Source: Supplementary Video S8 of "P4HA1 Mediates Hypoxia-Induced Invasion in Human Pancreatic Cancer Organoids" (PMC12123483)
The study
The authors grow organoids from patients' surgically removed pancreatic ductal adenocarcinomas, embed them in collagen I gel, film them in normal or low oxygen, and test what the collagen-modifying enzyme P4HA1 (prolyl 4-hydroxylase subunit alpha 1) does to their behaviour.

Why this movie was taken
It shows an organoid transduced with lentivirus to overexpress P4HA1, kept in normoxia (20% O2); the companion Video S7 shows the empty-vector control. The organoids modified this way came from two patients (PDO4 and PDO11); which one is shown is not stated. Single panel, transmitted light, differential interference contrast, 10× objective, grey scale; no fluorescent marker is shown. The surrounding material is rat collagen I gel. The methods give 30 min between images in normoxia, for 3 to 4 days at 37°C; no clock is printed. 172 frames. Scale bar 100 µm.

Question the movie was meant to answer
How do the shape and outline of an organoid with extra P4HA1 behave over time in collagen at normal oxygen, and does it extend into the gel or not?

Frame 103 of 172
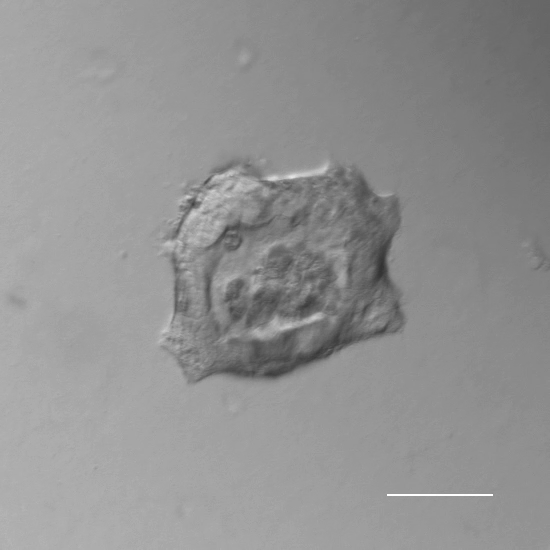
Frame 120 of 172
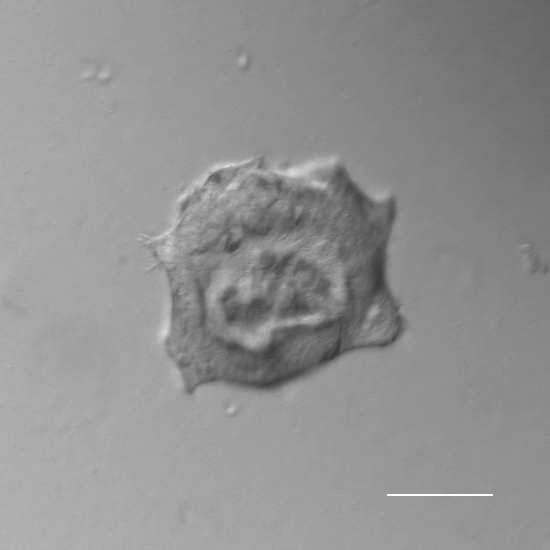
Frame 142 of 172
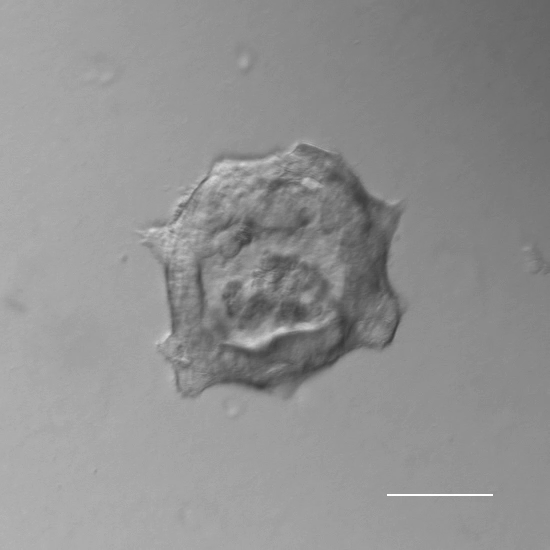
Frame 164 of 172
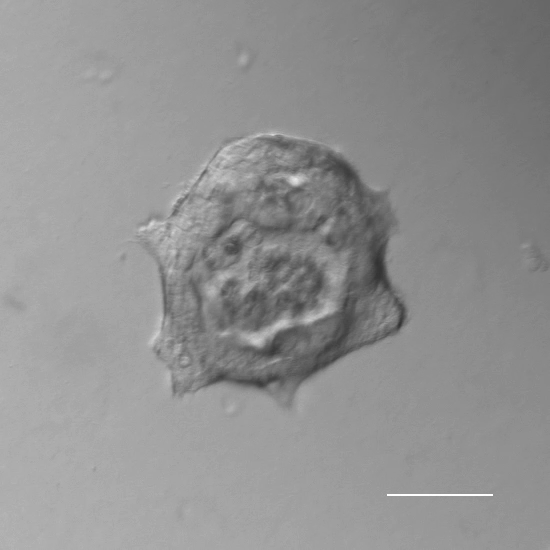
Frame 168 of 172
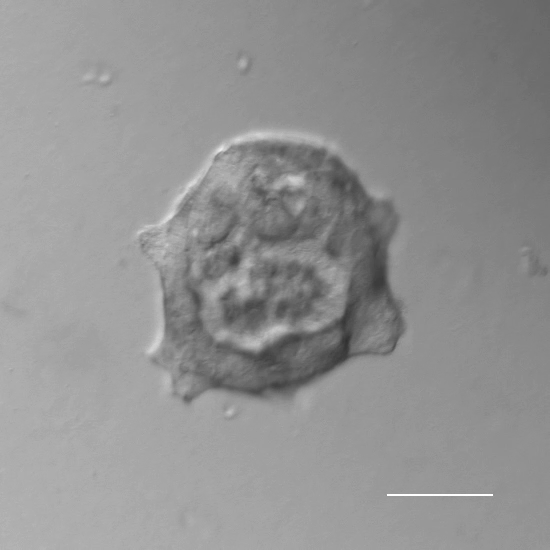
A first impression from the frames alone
A taut border is overgrown from its ends, leaving a persistent bright slit inside the tissue. Seen: from frames 88-113 the ragged upper-left tissue spreads along the straight border and shortens it, while a peak stands at the other end. In frames 120-142 tissue extends across the hollow from the fringe end. A bright slit remains near the former border while the edge advances to about 40 µm outside it. Established: epithelia close gaps over poorly adhesive regions by crawling and by cable tension. Inference: the organoid may grow by bridging its own concavities and trapping gel or fluid, rather than by strands. The trapped pocket could be remodelled collagen, or a new lumen.

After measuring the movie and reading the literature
Cancer organoid overgrows its edge, leaving a slit
In one pancreatic cancer organoid, tissue from both ends of a straight edge spread past it and left a small bright slit where the edge had been, though one flat image plane cannot show whether the slit is a sealed pocket or a fold seen through the tissue.

This is one event at one of three concave borders of one organoid, and the decisive test, a z-stack with collagen and polarity markers, cannot be run on it. Whether the slit is a sealed pocket is therefore unknown.

What is seen: from about frame 78 the upper border is straight and fixed in position (y~178 px). Ragged tissue from the upper left covers it, and the exposed bright length falls from about 69 µm at frames 78-81 to 25 µm at 110-113 and 14 µm at 114-117. At frames 116-119 a triangular flap appears from the peak at the right-hand end, outside the old edge, which remains as a bright strip below it. By frames 133-135 the flap meets the left tissue in projection and a short slit remains. The slit, about 17 x 9 µm, stands out in 31 of 31 frames from 142 to 172, and the outer edge settles 40-46 µm beyond it. The first reader's observation, including the distance, holds.

What speaks against an enclosed pocket: in frames 136-141 the slit nearly sinks to the level of neighbouring tissue. From frame 134 on its contrast falls as the tissue sharpens (r=-0.51), and during frames 117-135 the flap front moves in and out with focus (r=-0.85). Flap and old border thus probably lie at different depths. The slit also drifts about 18 µm. Against a pure focus effect, the correlation is absent within frames 142-172 (r=-0.08), and three later frames as sharp as 136-141 still show it. DIC shading could not tell fluid or gel from a dense object.

The best reading is advance from both corners leaving a cleft, open or closed, near the former gel-tissue interface. A fold at another depth is the main rival; a new microlumen is less likely because the strip was an outer border first. Crawling is inferred and cable tension untested. Bridging is not a general growth mode: the left and right concavities stay open, and five other movies, sampled by eye, show no clear repeat. No link to P4HA1 can be drawn.

The source paper scores invasion by class and outline; the passages, Fig. 5 and Supplementary Figs S1 and S5 do not report this event. Gap closure by suspended sheets is known in flat culture (PMC4309897), as are thickening and microlumens in PDAC organoids in collagen (PMC9445099, PMC11269295). What is left as new is a single, modest case in a human organoid in gel.

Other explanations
1. Flap and old border at different depths, overlapping in projection; slit is a fold or ridge (about 30%). For: flap edge follows focus (r=-0.85, f117-135); slit faint at f136-141; r=-0.51 over f134-172. Against: visible in 31 of 31 later frames, 3 of them equally sharp; edge stays advanced. Needs a z-stack.
2. New microlumen in thickened tissue (about 12%). For: PDAC organoids in collagen form clear microlumens (PMC11269295); rounded structures lie nearby at y~200-210, f155-169; the slit drifts. Against: the strip was an outer border before it was covered. Needs an apical marker.
3. Refractile debris or dead cell (about 5%). Against: continuous with the strip. DIC shading test inconclusive: bright-then-dark profile fits a wall of a fluid or gel space and also a small dense object.
4. Pure drift or focus artefact (about 3%). Against: small xy shifts; edge advance outlasts focus changes.

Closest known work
Nearest, PMC4309897 (opened): keratinocyte sheets close non-adherent gaps as suspended sheets. Same: tissue spans a region from its margins. Differs: flat ringed gaps; no gel, organoid or retained slit.
PMC9445099 (opened): murine PDAC organoids in collagen invade, thicken and nucleate microlumens along 'fault lines'. Same: collagen I, thickening, small internal spaces. Differs: spaces arise inside branches.
PMC11269295 (opened): clear and dark microlumens in PDAC organoids. Same: bright inclusion in transmitted light. Differs: arises by fluid intake or cell death.
PMC12527913 (abstract opening only): crawling at convex and cable-like motion at concave epithelial edges.
Left as new: one time-lapse case of a human PDAC organoid overgrowing its own edge in collagen with a slit near the old interface. No retrieved paper shows this, but searches covered titles and abstracts only.

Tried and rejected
Drift as cause: rejected. Defocus alone as cause of the slit: unlikely for f142-172 (31 of 31 frames, r=-0.08, three sharpness-matched frames), but not excluded over f134-172 (r=-0.51) or for the flap swing in f117-135. DIC shading to tell gel or fluid from solid: inconclusive. Repetition: 0 of 5 other movies, 2 of 3 concavities here stayed open. P4HA1 link: one organoid against one control, not testable.

